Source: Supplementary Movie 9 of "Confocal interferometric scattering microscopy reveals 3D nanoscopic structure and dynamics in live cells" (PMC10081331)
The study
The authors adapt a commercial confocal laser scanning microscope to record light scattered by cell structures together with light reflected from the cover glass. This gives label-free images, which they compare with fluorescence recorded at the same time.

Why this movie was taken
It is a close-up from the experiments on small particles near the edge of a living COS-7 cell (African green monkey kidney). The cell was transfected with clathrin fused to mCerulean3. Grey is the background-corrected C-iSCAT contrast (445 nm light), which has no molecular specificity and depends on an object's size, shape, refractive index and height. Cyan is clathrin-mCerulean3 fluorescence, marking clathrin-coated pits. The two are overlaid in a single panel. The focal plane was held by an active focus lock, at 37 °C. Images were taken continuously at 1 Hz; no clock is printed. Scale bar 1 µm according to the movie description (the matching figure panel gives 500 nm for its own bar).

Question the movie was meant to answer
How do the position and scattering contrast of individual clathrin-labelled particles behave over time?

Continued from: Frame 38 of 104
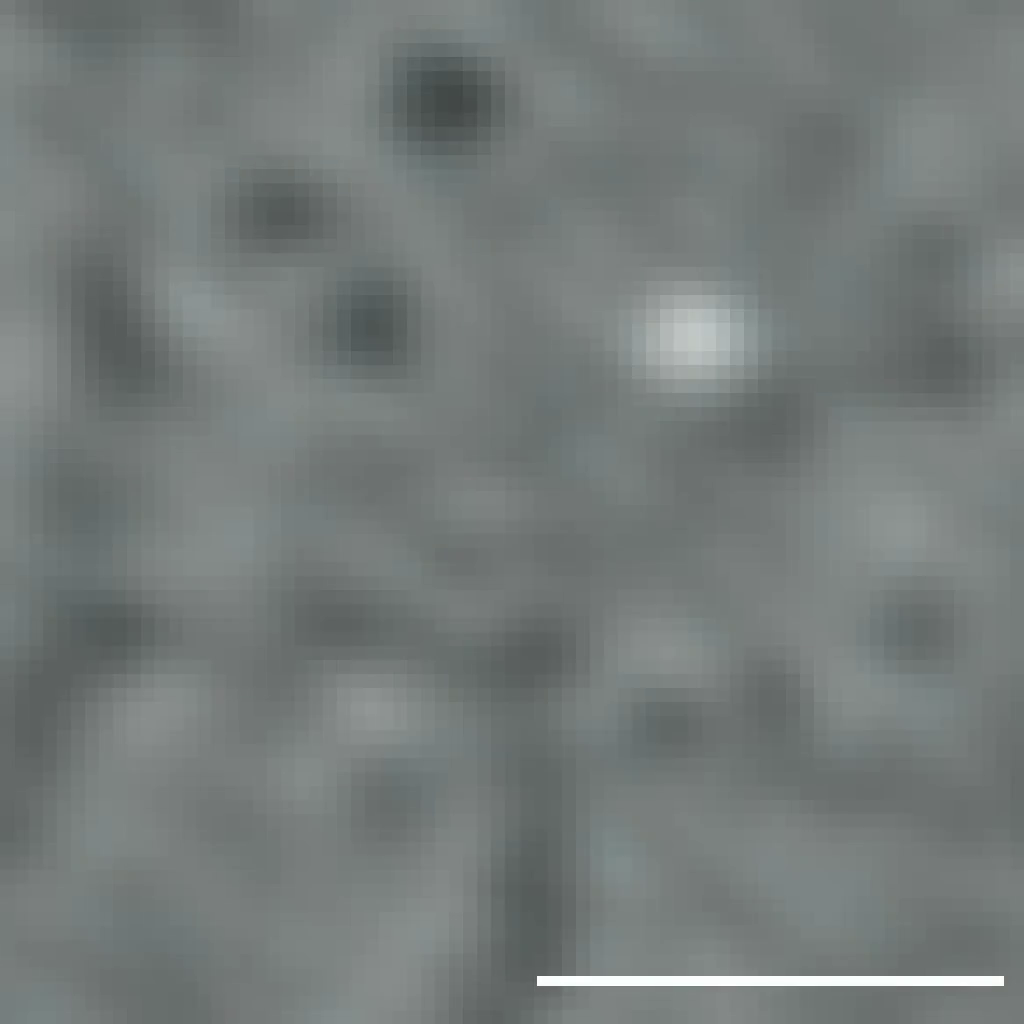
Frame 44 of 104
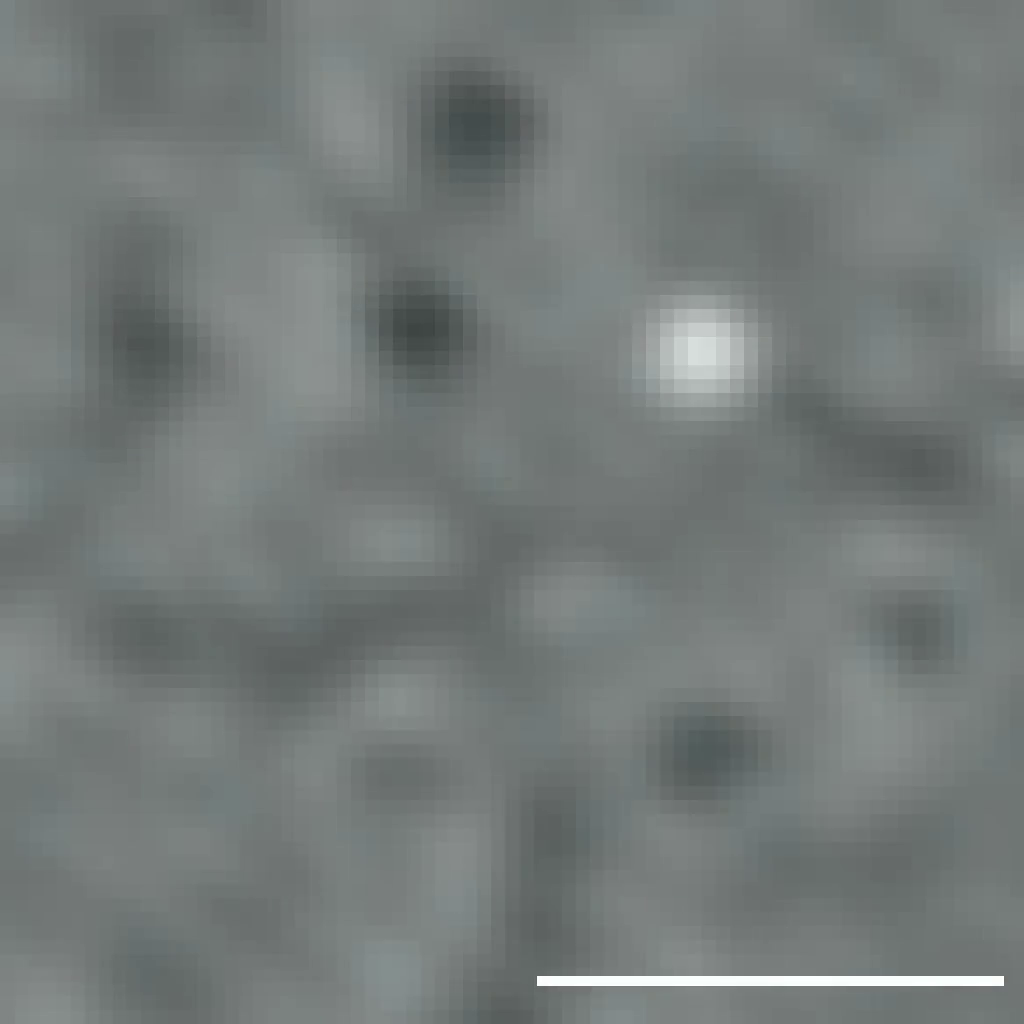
The upper member of the former pair drops out of view, while the lower one travels on alone. The first fades over two to three seconds and has not returned by frame 44, which fits a vesicle moving inward or passing through a height of little interference contrast. Uncoating could contribute, but clathrin is too near noise to show it. The lower member moves about 0.1 µm away from that site, dims near frame 41, then darkens, so contrast can recover without a new coat forming.

A new compact dark particle establishes itself about 0.2 µm from where the isolated one faded. It grows from the faint spot of frame 38 to roughly twice that contrast by frame 43. A vesicle settling near the glass, the old particle returning, or a pit assembling would all fit, and the bleached clathrin signal cannot choose.

The third scatterer also shifts, yet the bright spot moves only about 30 nm and a faint particle farther out stays still, so shared drift explains little of these few seconds.

The network closes an arc of strand beside the group by frame 40 and keeps its three-way junction until frame 42. Within a second the main strand then bows toward the particles, leaving the descending arm across a gap, probably a tubule reversibly detaching or changing height at one site.

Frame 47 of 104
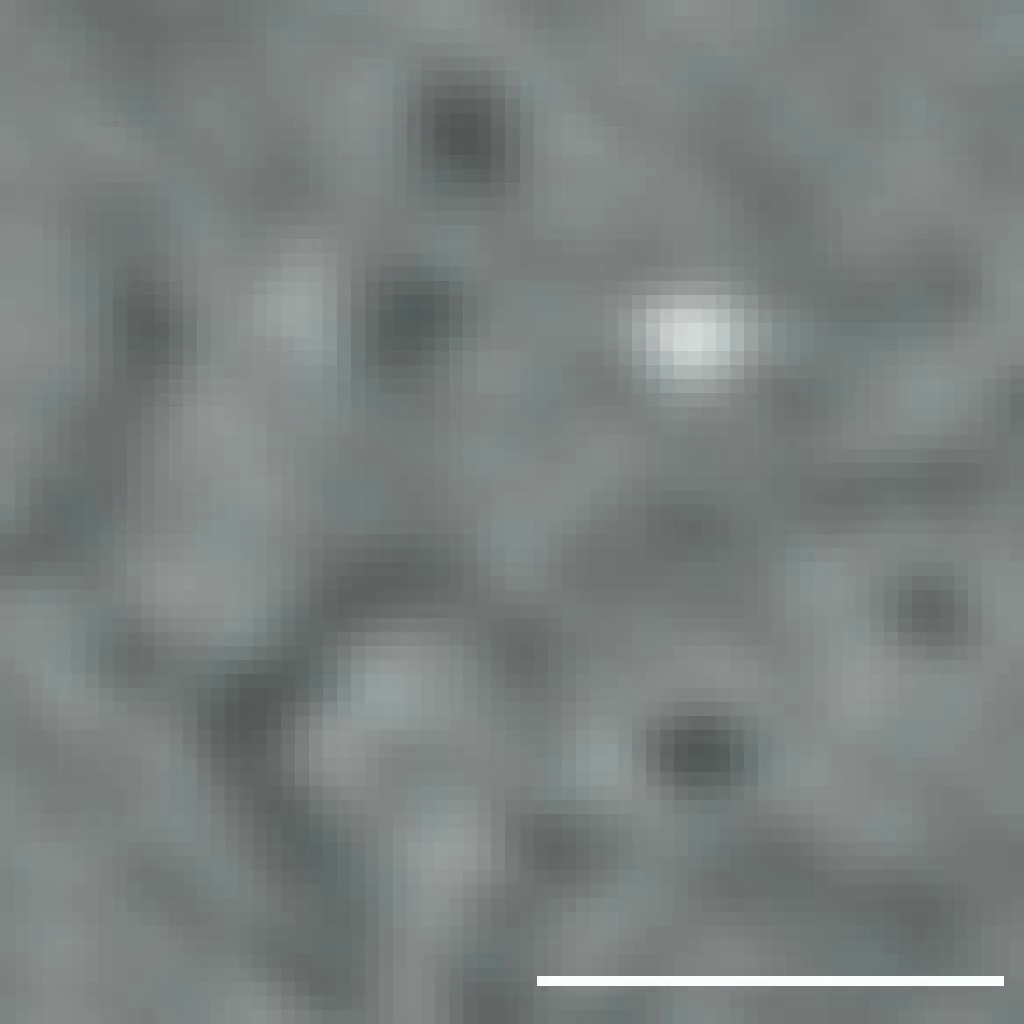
The membrane network now rebuilds rather than just reopening one gap. The descending arm joins the main strand within a second, as a diagonal branch, then breaks into fragments. By frame 46 a separate strand has appeared on the other side of the gap; a second later a strand there lies about 0.2 µm closer and continues into the main strand as a smooth arch, while the old arm has shrunk to a short stub. So my "reversible opening at one site" was too narrow. Sliding and fusing endoplasmic reticulum tubules would fit, but at 1 Hz a different tubule rising into interference contrast could look the same.

The compact particles shift only about 15 to 45 nm, so this remodelling still does not drag them along. One beside the bright spot stretches briefly, then becomes paler and more diffuse without leaving its site, probably through height change or overlap with a strand. The bright spot stays strong. Clathrin remains too weak to test uncoating.

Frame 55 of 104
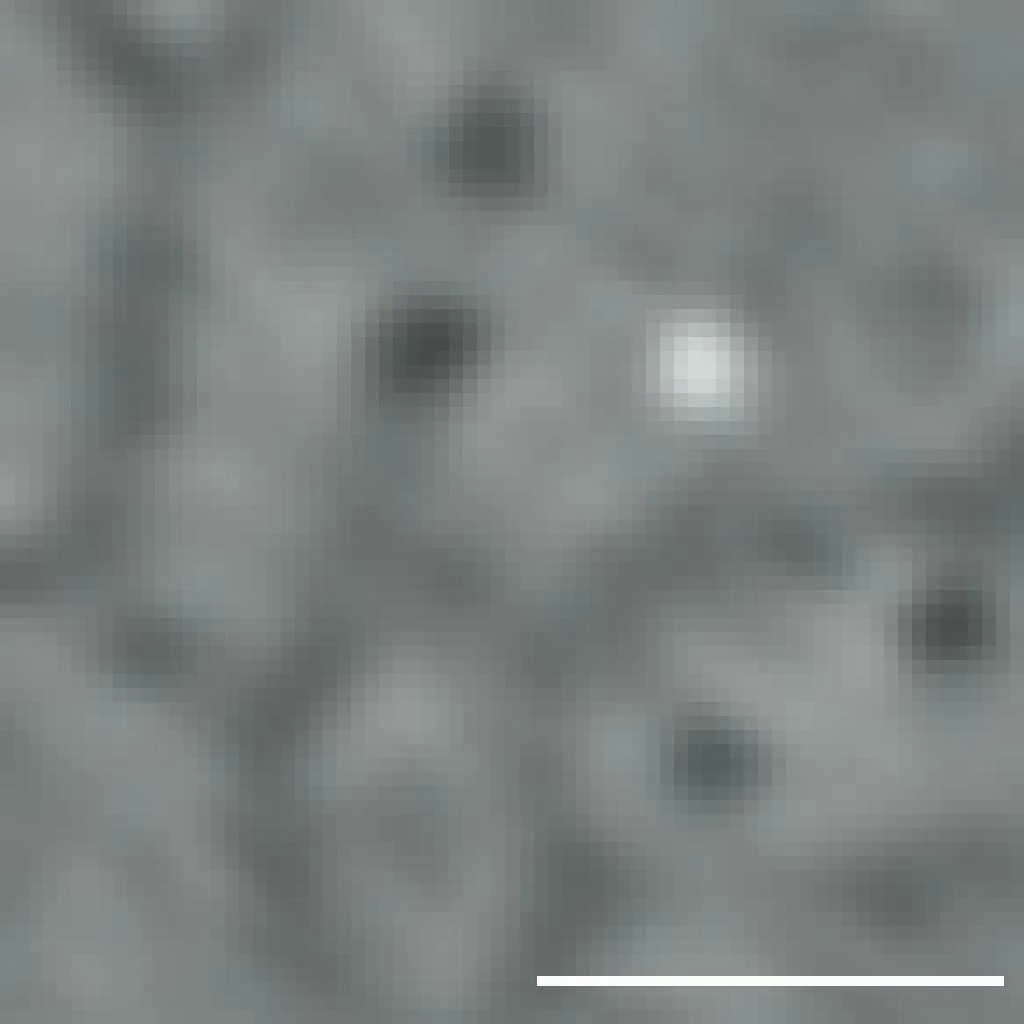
The membrane network takes its new arch apart within a second or two, then builds a more closed layout. By frame 52 a descending arm meets the main strand again, and by frame 55 two arms enclose an open space between them. Along the far side of the group, short dark pieces become one longer strand that forks at its end in the last second or two. Endoplasmic reticulum tubules that slide and fuse would fit, but so would tubules changing height.

The particle that had paled beside the bright spot darkens again within a second, and a faint outlying one darkens unevenly over about seven seconds. Neither gains clear clathrin signal, so changing height or overlap is likelier than coat growth.

All five compact particles, including the bright spot, shift about 30 to 75 nm in broadly the same direction. In the wider clathrin recording, the texture of the bare glass beside the cell slides at a similar rate, about 6 nm per second, in this part of the record. Slow common displacement here is therefore probably sample drift, not independent vesicle motion.

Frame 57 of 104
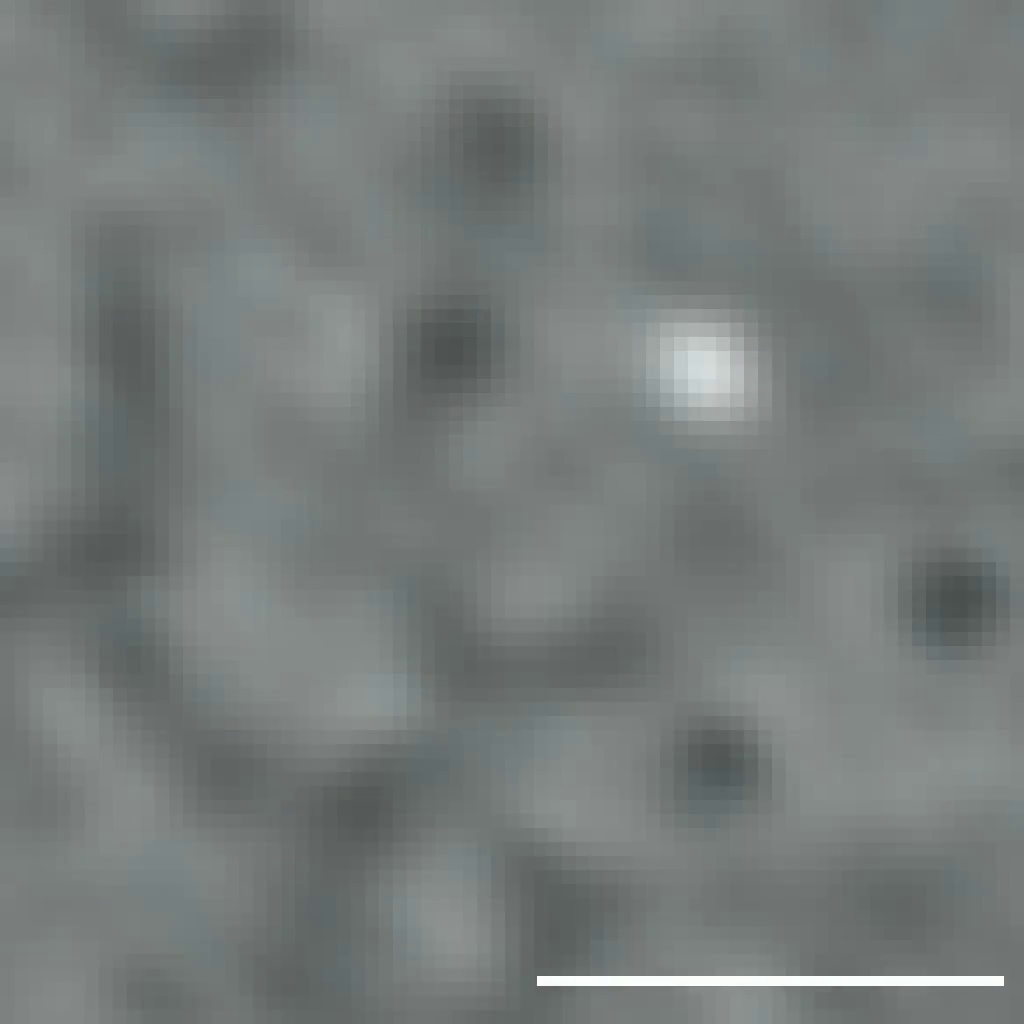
The membrane network replaces its closed layout within a second. By frame 56 a new strand bridges the persistent strand on the far side of the group to the central arms. A second later that bridge bows about 0.15 µm away from the particles and bounds a wider open space. The former enclosure narrows as its junction appears to shift the same way, while much of the main strand near the particles fades, leaving a short cup-shaped piece. Endoplasmic reticulum tubules could be sliding and fusing like this, but at 1 Hz a different tubule changing height could mimic it.

The bright spot, the topmost particle and the lowest one stay within roughly 10 nm, while two others each shift about 50 nm in different directions. Slight drift therefore cannot explain those two steps, which suggest loosely tethered vesicles or overlap with passing strands. A faint, diffuse scatterer beyond the bright spot also nearly vanishes within a second. Clathrin is still near noise, so no loss of contrast here can be called uncoating.

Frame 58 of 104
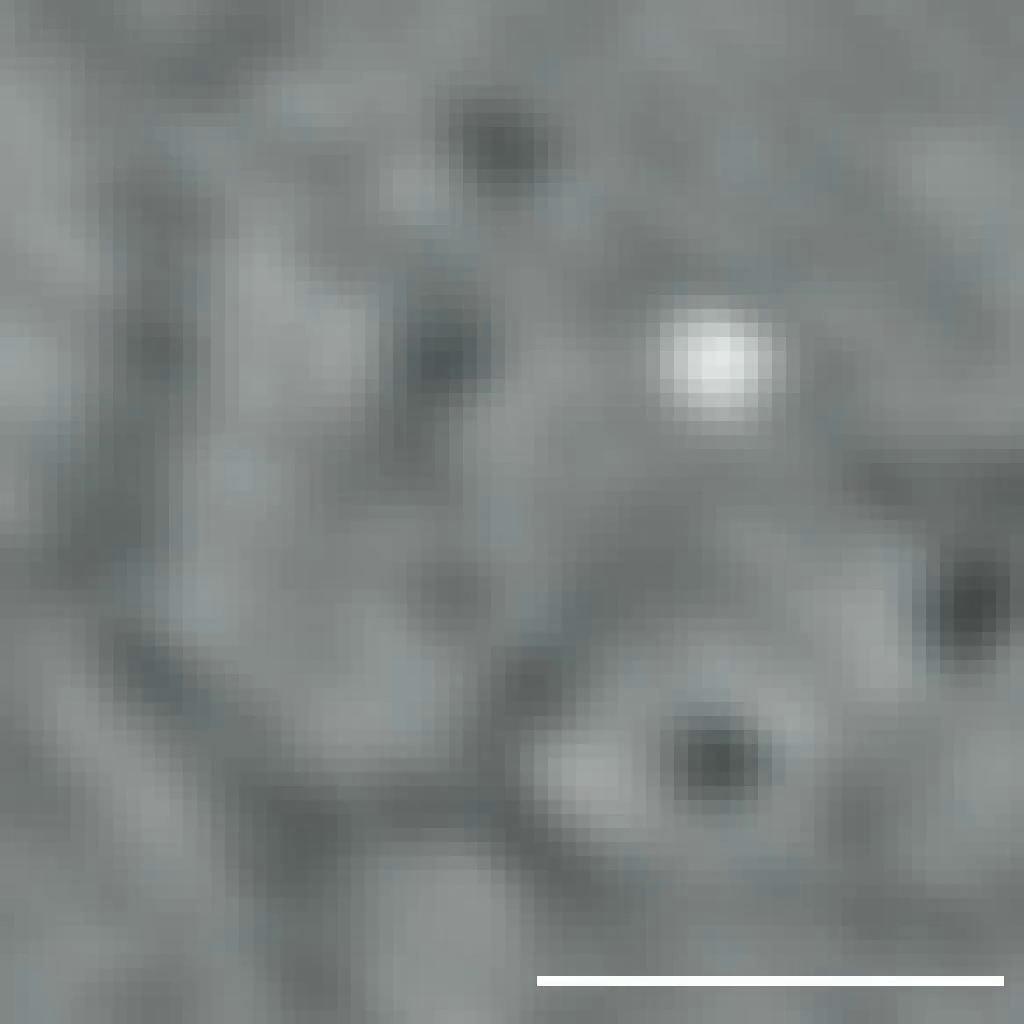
The membrane network rebuilds the main strand in the second after it faded to a cup-shaped piece, but with the opposite curvature. The strand now arches over the lowest particle, and the descending arm joins its base, so a dark outline partly encloses that particle. The bridge made at frame 56 persists and feeds the same junction, while the long strand on the far side of the group lies about 75 nm closer to the particles. A tubule sliding and rejoining, as endoplasmic reticulum does in other cells, would fit, but a different tubule changing height could draw the same arch, and the particle's own interference rings may add to the outline.

The enclosed particle moves only about 10 nm, so the new strand does not push or carry it. The outermost dark particle shifts roughly 40 nm and looks elongated just as a strand darkens beside it, so overlap may explain part of that step. Faint clathrin tints still flicker, giving no sign of coat gain or loss.

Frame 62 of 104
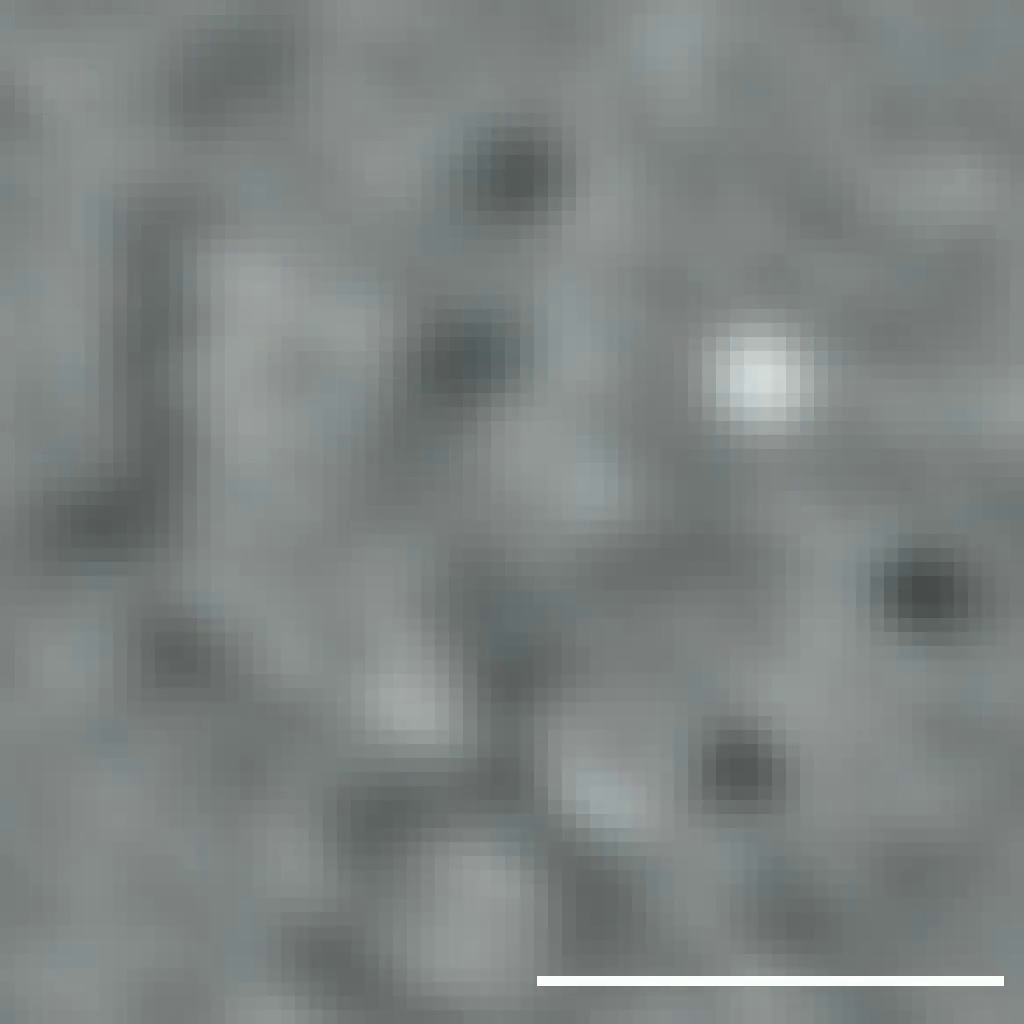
The outermost dark particle moves independently of its neighbours: it travels about 0.1 µm inward, mostly in the first two seconds, while the other four shift roughly 45 to 100 nm another way. The bright spot makes most of its move in the last second, when smaller shifts of the other three suggest a little shared drift. The gap between the outermost particle and the bright spot narrows from about 0.77 to 0.58 µm, so drift cannot explain it; a loosely tethered vesicle pulled or diffusing within its confinement is likelier. The outermost particle is round again, supporting strand overlap as the cause of its elongation at frame 58.

The membrane network's arch over the lowest particle opens within a second, while that particle stays, so its own interference rings contributed little. By frame 62 the bridge to the far-side strand has broken, leaving a hooked end and a separate fragment, while the central junction survives. Tubule sliding or height change could produce this. Clathrin remains uninformative.

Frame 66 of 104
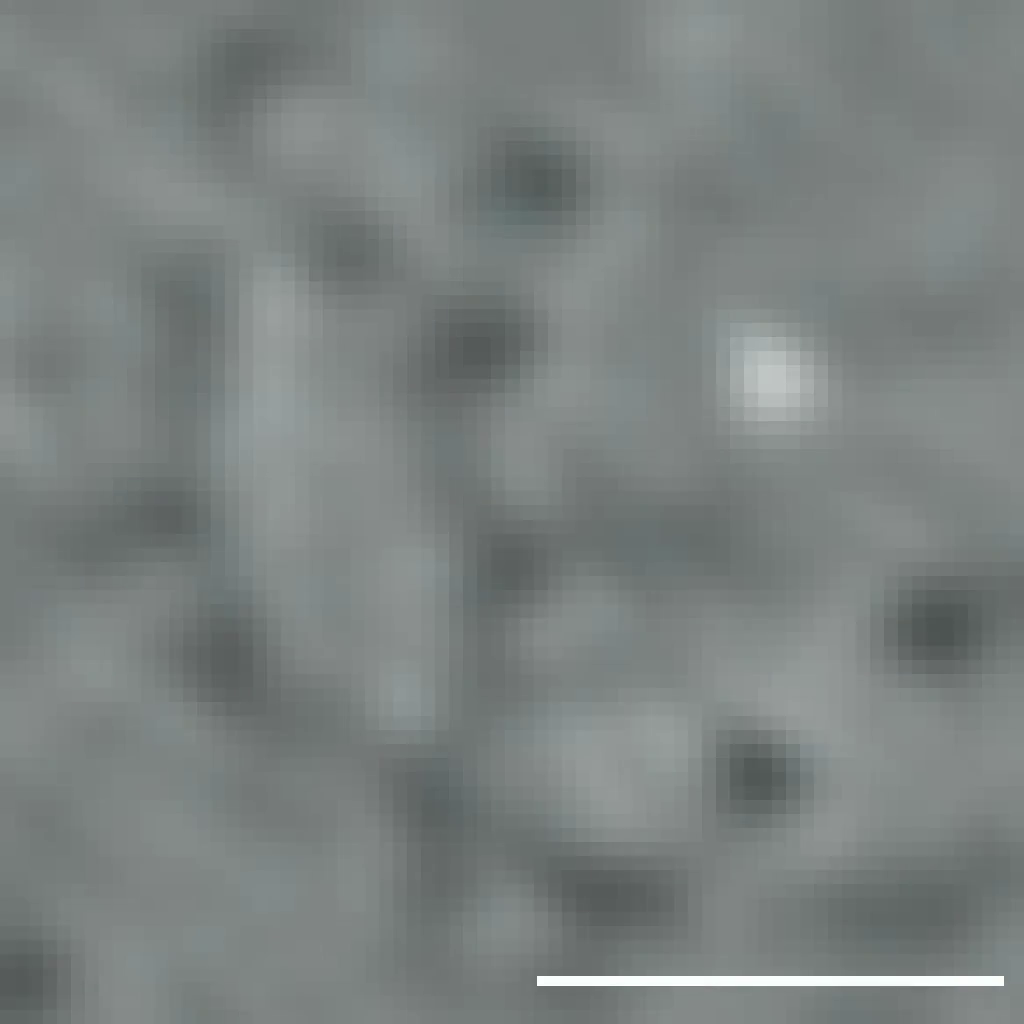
The outermost dark particle partly undoes its earlier approach to the bright spot, as expected of a vesicle moving on a loose tether. It moves about 90 nm toward the lowest particle in the first two seconds, then nearly stops, and its gap from the bright spot widens from about 0.58 to 0.64 µm. The other four particles shift only about 25 to 45 nm, mostly the same way, so slight drift may contribute to those.

The membrane network narrows an open space: its two descending arms form an inverted V until frame 63, then by frame 64 one stands nearly upright and the other is a separate short piece. A second later, a diagonal branch bridges again toward the far-side strand, fading somewhat by frame 66. Tubules could be sliding and reconnecting, or changing height.

A compact scatterer appears beside that strand in the last second, too fast for coat assembly and without clear clathrin. The bright spot weakens slightly without moving much, possibly through a height change.

